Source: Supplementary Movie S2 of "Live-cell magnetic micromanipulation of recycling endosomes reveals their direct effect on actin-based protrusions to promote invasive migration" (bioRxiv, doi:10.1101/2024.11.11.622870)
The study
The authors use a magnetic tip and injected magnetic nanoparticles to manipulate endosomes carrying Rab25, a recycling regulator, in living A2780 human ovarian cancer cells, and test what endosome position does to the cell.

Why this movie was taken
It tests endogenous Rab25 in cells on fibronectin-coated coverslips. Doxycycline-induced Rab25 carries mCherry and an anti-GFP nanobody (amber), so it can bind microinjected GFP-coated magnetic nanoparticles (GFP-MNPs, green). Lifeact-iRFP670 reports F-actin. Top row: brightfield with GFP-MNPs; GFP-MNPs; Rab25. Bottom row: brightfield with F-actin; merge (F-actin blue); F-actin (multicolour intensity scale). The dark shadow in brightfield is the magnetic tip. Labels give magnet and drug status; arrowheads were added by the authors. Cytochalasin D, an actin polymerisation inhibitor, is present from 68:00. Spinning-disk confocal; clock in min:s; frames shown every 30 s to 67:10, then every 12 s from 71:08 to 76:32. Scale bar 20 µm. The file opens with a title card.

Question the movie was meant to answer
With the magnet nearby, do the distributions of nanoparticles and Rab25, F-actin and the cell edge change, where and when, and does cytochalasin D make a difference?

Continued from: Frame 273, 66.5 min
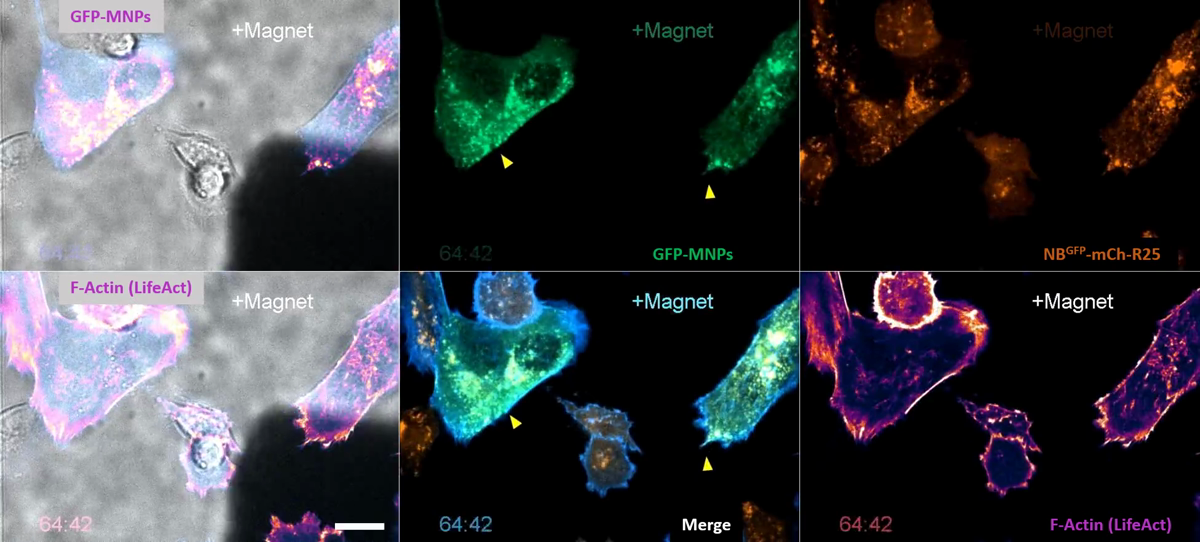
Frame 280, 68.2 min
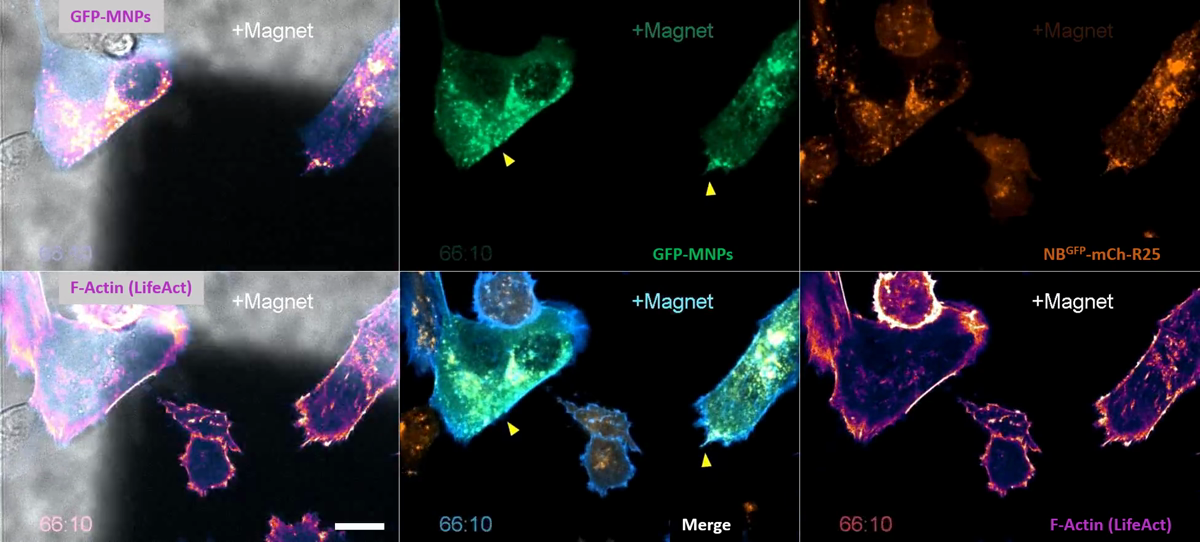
The cells barely respond over these 90 s, although the pull on them changes again, this time still without cytochalasin D. The magnet advances in steps past the particle-free pair, and by 66:10 it overlaps the larger cell's arrowed margin and nucleus in projection as well as the smaller cell's front. The larger cell should therefore feel a much stronger force than before, but its GFP-MNPs stay along the arrowed margin and around the nucleus, Rab25 stays mostly around the nucleus, and its thin F-actin line along that margin neither thickens nor advances. Seconds are probably too short for endosomes held by motors and crowding to move far.

In the smaller cell, the corner focus and spiky rim persist, with only turnover-sized flicker. The particle-free pair is equally stable while the tip covers it.

Because the tip blocks brightfield but not fluorescence, it probably hovers above the cells; the pull then has an upward component and a weaker sideways one when the tip is overhead.

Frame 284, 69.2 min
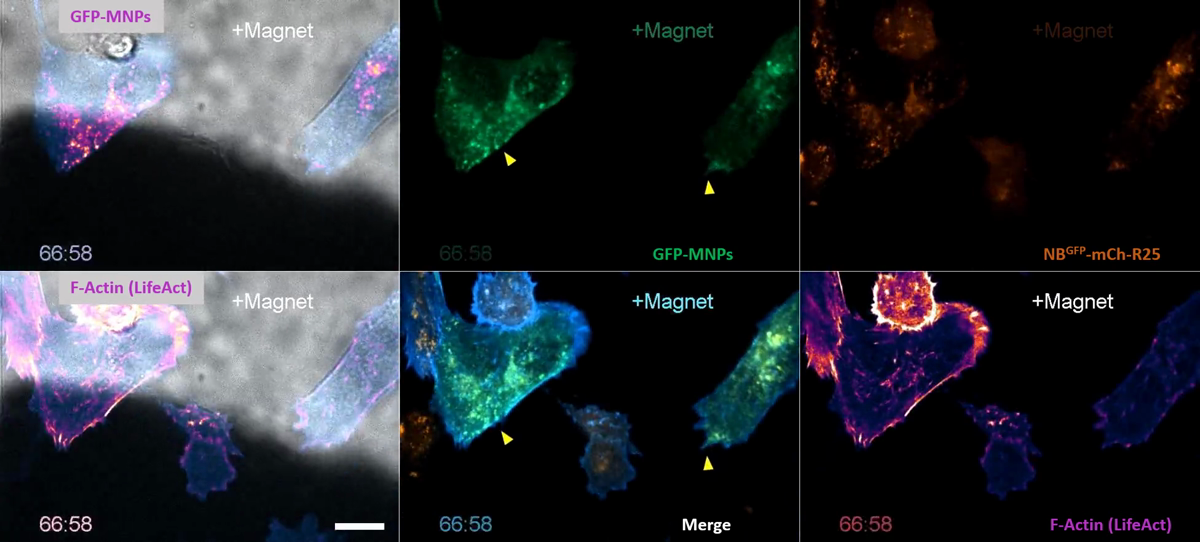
The cells are probably not losing actin here; the view has moved closer to the coverslip. In a single step by 66:22, the larger cell's GFP-MNP haze thins, its actin-rich lobe near the nucleus shows a wider, spiky margin, and F-actin stays strong at its pointed corner. Meanwhile F-actin and Rab25 dim together in the smaller cell and the particle-free pair, partly recover at 66:34, then dim again. Filament loss would not reverse so quickly across several cells, so a tilted focal plane, perhaps disturbed by the moving tip, fits better.

The magnet withdraws from the smaller cell's front and ends over the larger cell's pointed corner. Captured puncta dot that corner and margin but do not visibly stream toward the tip, and neither injected cell's edge advances.

Because this dimming precedes cytochalasin D, low F-actin in the smaller cell afterwards could not by itself show a drug effect. This frame is a safer baseline for the drug than the brighter views before it.

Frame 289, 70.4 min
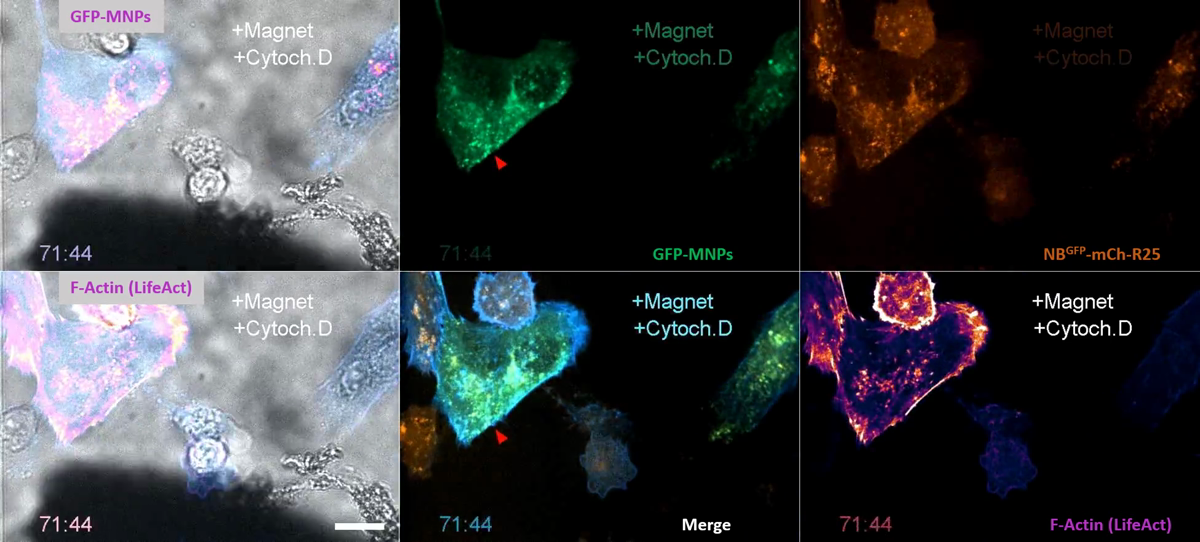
The larger cell's actin is reorganising in a way that fits cytochalasin D. By 71:08, about three minutes into the drug, its fine internal filaments have given way to scattered bright F-actin foci. In other cells, barbed-end capping similarly leaves short filaments that myosin gathers into clumps. Its arrowed margin, pointed corner and lobe nevertheless keep strong F-actin, so stable cortical filaments probably outlast growing ones, and the edge neither advances nor clearly retracts.

The smaller cell's front loses nearly all visible F-actin, yet a small patch of GFP-MNPs and Rab25 remains there, so captured membranes can stay without a bright actin rim. F-actin also fades in the particle-free pair, as expected of a drug acting on every cell. However, its Rab25 persists, background rises and brightfield sharpens, so a changed focal plane may exaggerate the loss.

From 71:08 to 71:44 fluorescence barely changes as the magnet shifts, placing the main transition in the unshown gap. When the tip draws back at 71:44, the particle-free pair shows a pale, rounded bulge that was absent at 63:54; a cortex weakened by cytochalasin D could bleb this way.

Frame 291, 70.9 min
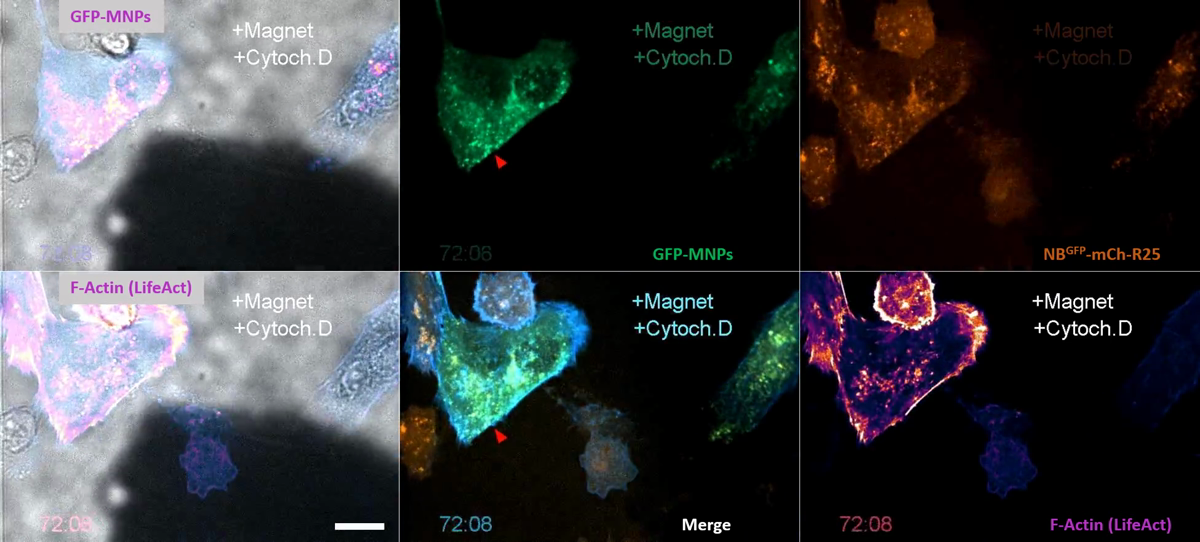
The cells hold their drug-treated state while the pull on them changes. The magnet stays put until 71:56, then by 72:08 jumps over the particle-free pair, its edge near the smaller cell's front and the larger cell's arrowed margin. Both injected cells should therefore feel a stronger force, if the tip's height is unchanged.

Neither responds visibly. The larger cell keeps its F-actin foci and the bright F-actin along its arrowed margin, which does not advance, and its GFP-MNPs and Rab25 remain scattered around the nucleus and toward the pointed corner. In the smaller cell, a small patch of captured Rab25 stays at a front nearly empty of F-actin. Even if cytochalasin D has loosened the actin mesh, microtubule motors and crowding probably still restrain endosomes, and at most 12 s of new pull is too short to judge.

The particle-free pair's scalloped outline and dim F-actin are also unchanged, so the jump itself causes no obvious general effect. This frame starts the closer-range test under the drug.

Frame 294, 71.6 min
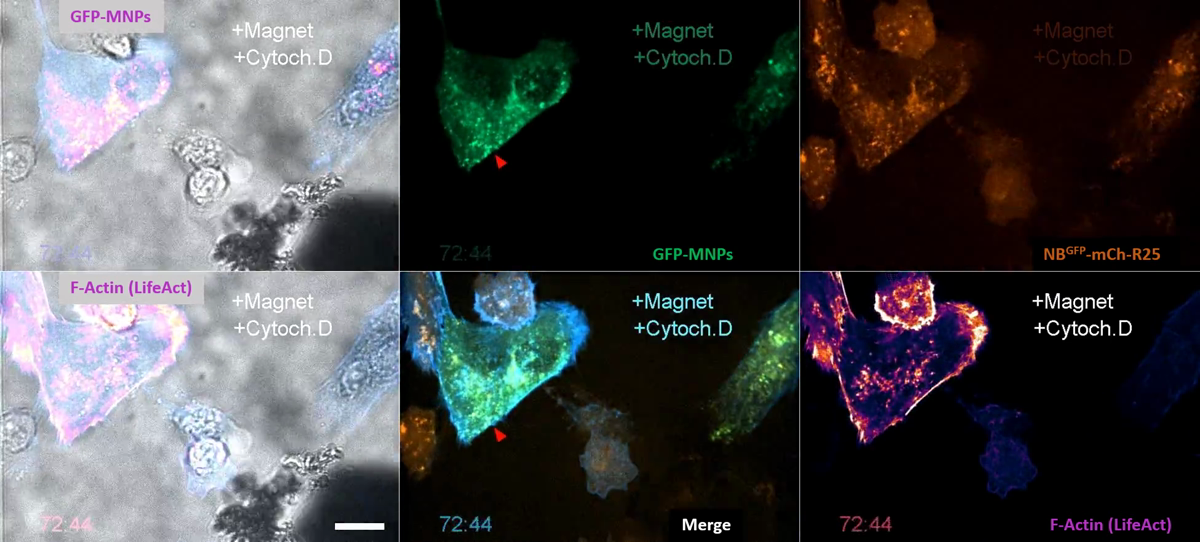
The cells keep their drug-treated state through the closest pass of the magnet and its withdrawal. At 72:20 the tip advances over the smaller cell's front, at 72:32 it lies at the larger cell's pointed corner, and by 72:44 it has retreated far from the larger cell, so each strong pull lasted only seconds.

Neither injected cell's edge advances or retracts. The larger cell's F-actin foci and bright margin stay fixed, as expected if capped, clumped filaments turn over slowly, and its GFP-MNPs and Rab25 do not stream toward the tip. In the smaller cell, Rab25 and particles look hazier in the last step only, as background rises; a focus or light-scatter change explains this better than release from endosomes. Its captured patch remains at the actin-poor front.

With the shadow gone, the particle-free pair still shows the granular cell with its pale bulge and the rounded partner seen at 71:44. The bulge has outlasted a minute, longer than a bleb normally takes to be pulled back in by a rebuilt cortex, which fits blocked actin assembly.

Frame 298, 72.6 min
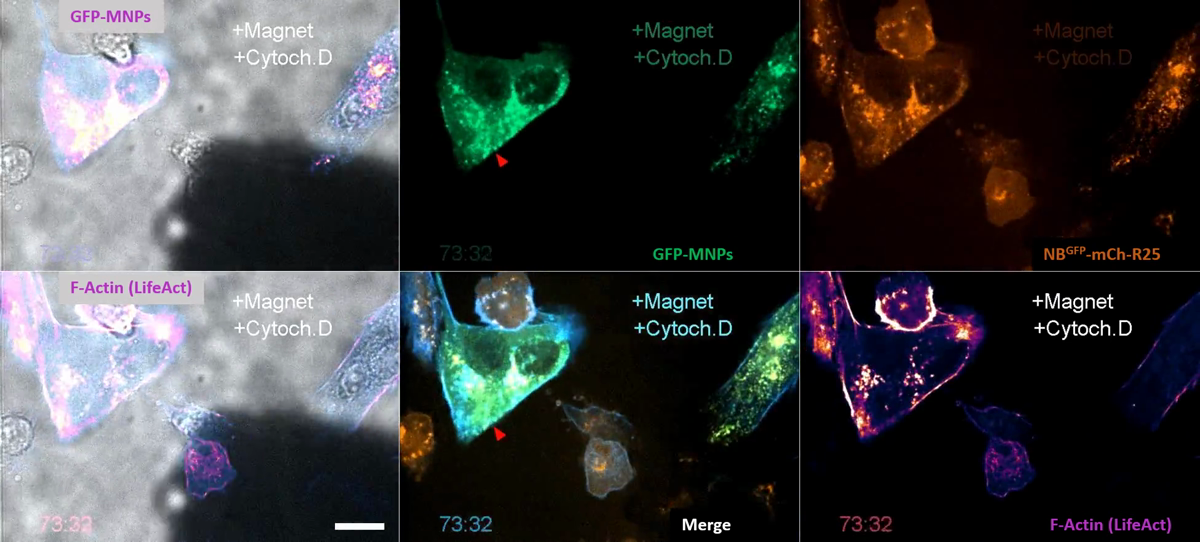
The cells are probably not rebuilding actin here; the view has moved up from the coverslip. By 72:56 the nuclei stand out as dark voids, F-actin in the rounded cell of the particle-free pair becomes a cortical ring and the larger cell's corner fades. The corner returns by 73:08 as the plane settles partway back, too fast and too widespread for regrowth.

In the smaller cell, thin F-actin lines run along its flanks at this level, so part of its apparent loss at the base is a focus effect. Its front still lacks the earlier dense rim, although captured Rab25 puncta remain there. In the larger cell, F-actin foci persist inside and along the margin, and the rounded particle-free cell also carries small foci, consistent with cytochalasin D clumping actin regardless of particles.

The magnet returns at 73:20 and by 73:32 reaches the smaller cell's front. Neither edge advances and no puncta visibly stream toward it, though this pull has lasted only seconds.

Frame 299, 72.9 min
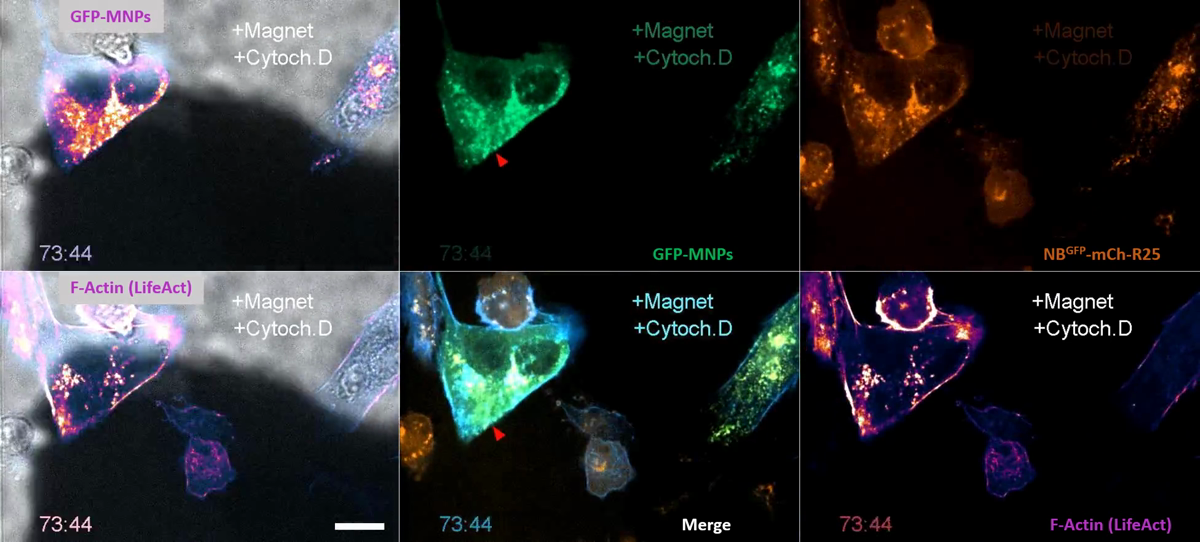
The cells hold their drug-treated state while the larger one comes under probably its strongest pull of the cytochalasin D phase. Within 12 s the magnet sweeps over that cell's pointed corner, arrowed margin and part of its nuclear region, while still reaching the smaller cell's front.

The larger cell's GFP-MNPs and Rab25 stay packed around the nuclei and toward the corner, with no visible streaming. Its F-actin foci and bright margin keep their places, and the edge neither advances nor retracts; the foci only look more vivid because the overlay now sits on shadow. With so much of the tip overhead, much of the force is probably upward, which would give endosomes little sideways drive, and crowding and microtubule motors may still hold them.

The smaller cell keeps its captured puncta at an actin-poor front. The particle-free pair is unchanged too, so the move itself does not disturb the cells. The absence of a response over seconds cannot yet be credited to the drug, since similar brief passes before it also moved nothing.

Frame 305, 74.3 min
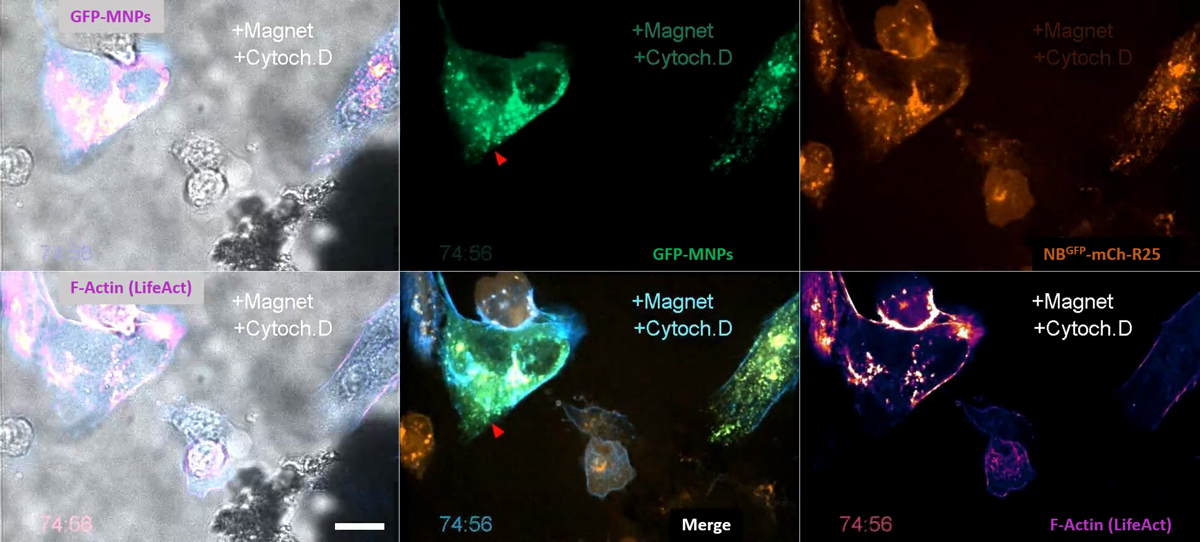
The larger cell's actin cortex gives way at its pointed corner and is drawn deep into the cell. Corner F-actin is already down by about a quarter at 73:56, halves by 74:08 and is nearly gone by 74:32. The far end of the actin clumps travels roughly 19 µm inward by 74:56, fastest between 74:08 and 74:20 at about 0.45 µm/s. The other internal foci, the smaller cell and the particle-free pair hardly change, arguing against a general focus shift.

A dim GFP-MNP haze with puncta still reaches toward the old corner, so part of the cytoplasm remains there without its actin edge. This is therefore a collapse of the actin cortex more than a full retraction of the cell. With barbed ends capped, residual myosin tension could probably pull a weakened cortex off its adhesions and bundle it inward.

The loss begins while the magnet still lies over this corner at 73:44–73:56 and continues as it moves along the margin, so release of the pull is unlikely to be the trigger; strong pulling or contact could contribute, as could the drug alone. GFP-MNPs and Rab25 thin at the corner but do not stream after the tip, and neither injected cell protrudes.

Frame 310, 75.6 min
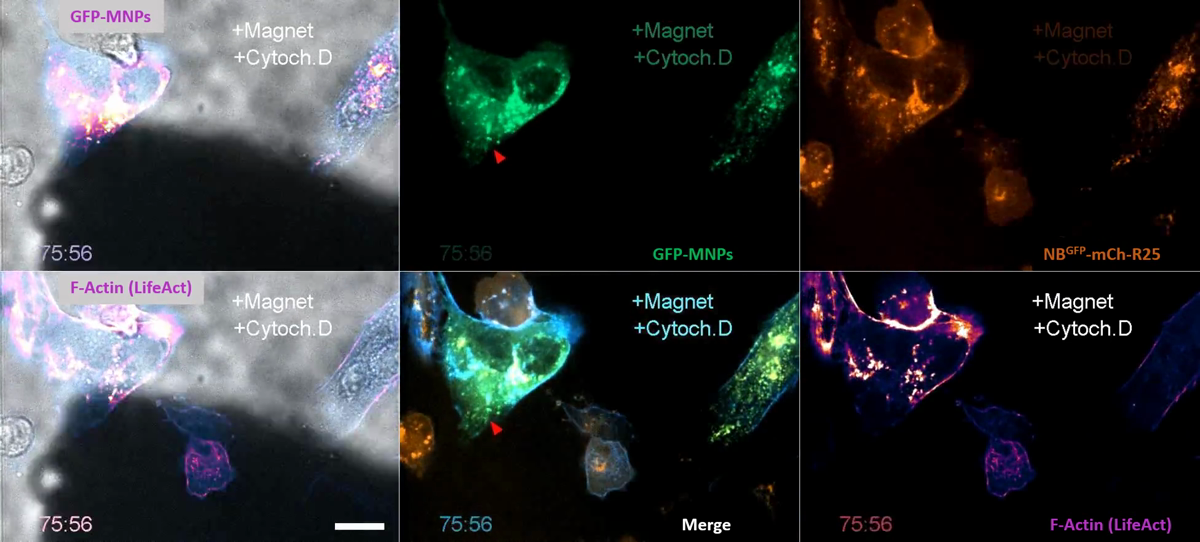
The larger cell's broken corner keeps giving way slowly and does not rebuild its F-actin edge. With the magnet held away until 75:44, the clumped foci left by the collapse creep about 3 µm further inward over the minute, far slower than before, and the GFP-MNP haze in the old corner thins a little more. A decaying movement like this fits tension running down in a torn network whose capped barbed ends cannot regrow a cortex, though one minute is short for repair.

By 75:56 the magnet sweeps back over this corner, the particle-free pair and the smaller cell's front. The collapse does not speed up, which weakens the idea that each tip pass mechanically disrupts the corner, but its earlier failure may have left little to break. GFP-MNPs and Rab25 do not gather toward the tip, and neither edge advances, though this pull has lasted at most 12 s.

The particle-free cell's bulge persisted until shadow covered it. In other cells, bleb retraction is thought to need a re-formed actin cortex [PMC4632591], so its persistence fits cytochalasin D acting independently of particles.

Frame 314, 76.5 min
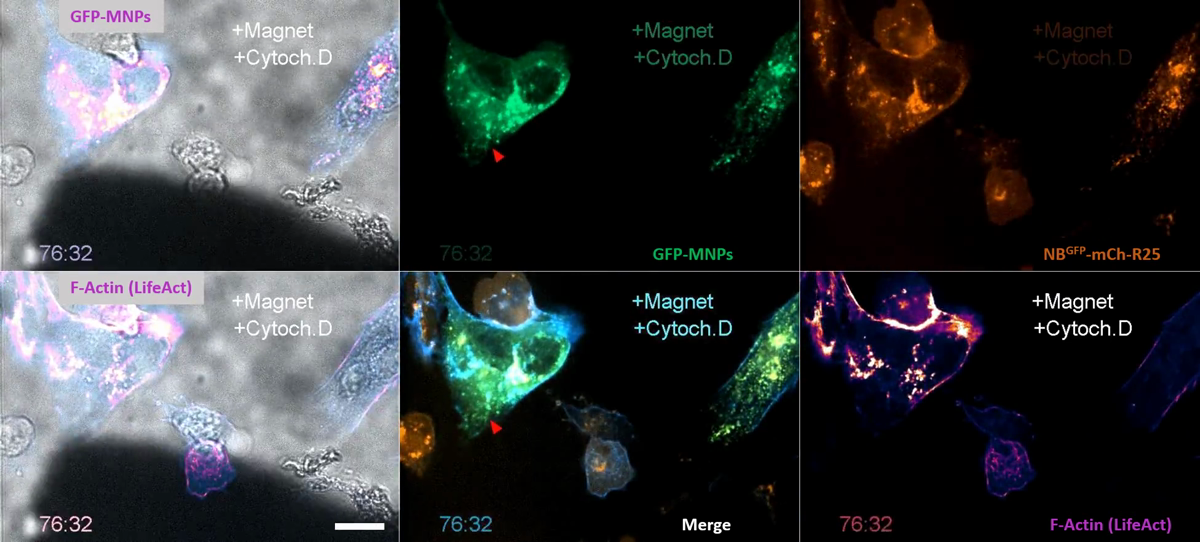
The cells end the movie in their drug-treated state, with no protrusion or repair. The magnet retreats from both injected cells by 76:08 and then shifts only slightly. The larger cell's collapsed corner has almost stopped moving and does not regrow F-actin; its foci and scattered Rab25 stay close to their places.

The smaller cell retains captured puncta at its actin-poor front. In the particle-free pair, the pale bulge reappears once the shadow lifts, consistent with a bleb that capped filaments cannot retract.

Overall, pulling was accompanied by gathering of GFP-MNPs and some Rab25 at the magnet-facing margins of both injected cells, stronger F-actin at the smaller cell's front and an early outward step of about 2 µm that was later partly lost. Cytochalasin D disrupted actin without clearly displacing the smaller cell's front Rab25, and no edge advanced under it. Outline changes in particle-free cells, focus shifts and brief pulls under the drug leave Rab25's causal role suggestive rather than shown here.

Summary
Rab25 marks recycling endosomes, which return cargo to the plasma membrane. The nanobody couples Rab25 to GFP-MNPs so that a magnet can pull these membranes, while F-actin growth would drive any protrusion. At 00:00 both injected cells already had F-actin-rich margins, and most captured Rab25 lay deeper in the cell. Between 01:00 and 13:30 the view drifted above the coverslip, hiding the adherent edges.

Back at the coverslip by 14:50, GFP-MNPs and some Rab25 had gathered along the larger cell's arrowed margin and at the smaller cell's arrowed tip. Compared with 00:00, the larger cell's arrowed edge stood about 2 µm further out, and the smaller cell's front was about 1–2 µm broader and further forward. Gathering continued: at the smaller cell's front, Rab25 and F-actin rose together until about 30:20, then levelled off. Much of the edge gain was later lost.

By 71:08, under cytochalasin D, F-actin in the larger cell had broken into foci, and the smaller cell's dense rim was gone. The larger cell's corner actin collapsed from about 73:56 to 74:56, moving roughly 19 µm inward, and did not recover by 76:32.

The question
The movie answers this partly. Captured material does redistribute: between 00:00 and 14:50 GFP-MNPs roughly double at the larger cell's arrowed edge relative to its interior, with a smaller gain in Rab25, and both collect at the smaller cell's tip, persisting to 67:10. F-actin at the smaller cell's front rises about 2.5-fold from 15:20 to 30:20, against 1.9-fold in the particle-free pair. The edges make a small early advance where material gathers, but its timing is hidden by the focus drift, particle-free outlines shift too, and F-actin and Rab25 rise together, so causality is not shown.

Cytochalasin D makes a difference to actin (71:08–76:32), including in cells without particles, while Rab25 stays at the smaller cell's front. No edge advances under the drug. However, little protrusion was under way to block, the pulls were brief, and dimming at 66:22 preceded the drug. Focus shifts and the 67:10–71:08 gap weaken the comparison further.

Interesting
First, captured puncta remain at the smaller cell's front after its dense F-actin rim is lost (72:44, 76:32). Microtubules, crowding or membrane tethers could hold them. I am fairly sure they persist, but not why. Removing the magnet, with or without nocodazole, while tracking single endosomes would test this.

Second, the larger cell's corner actin fails over about a minute, beginning while the magnet lies over it. A weakened cortex could be pulled in by myosin tension, with the strong pull or tip movement contributing; release of the pull is an unlikely trigger. I am confident of the collapse and unsure of its cause. Blebbistatin, an adhesion marker and drug-treated cells without a magnet would separate these.

Third, GFP-MNPs gather at the margins more strongly than Rab25, while large clusters stay deep. In the same study's movie of particles alone (Movie S1), particles collect at the magnet side within about 3 min, so unbound particles probably make up part of the band here, and motors or the nucleus may restrain captured endosomes. I am moderately confident, because focus affects brightness. Three-dimensional tracking by endosome size under measured force, with and without motor inhibition, would test it.

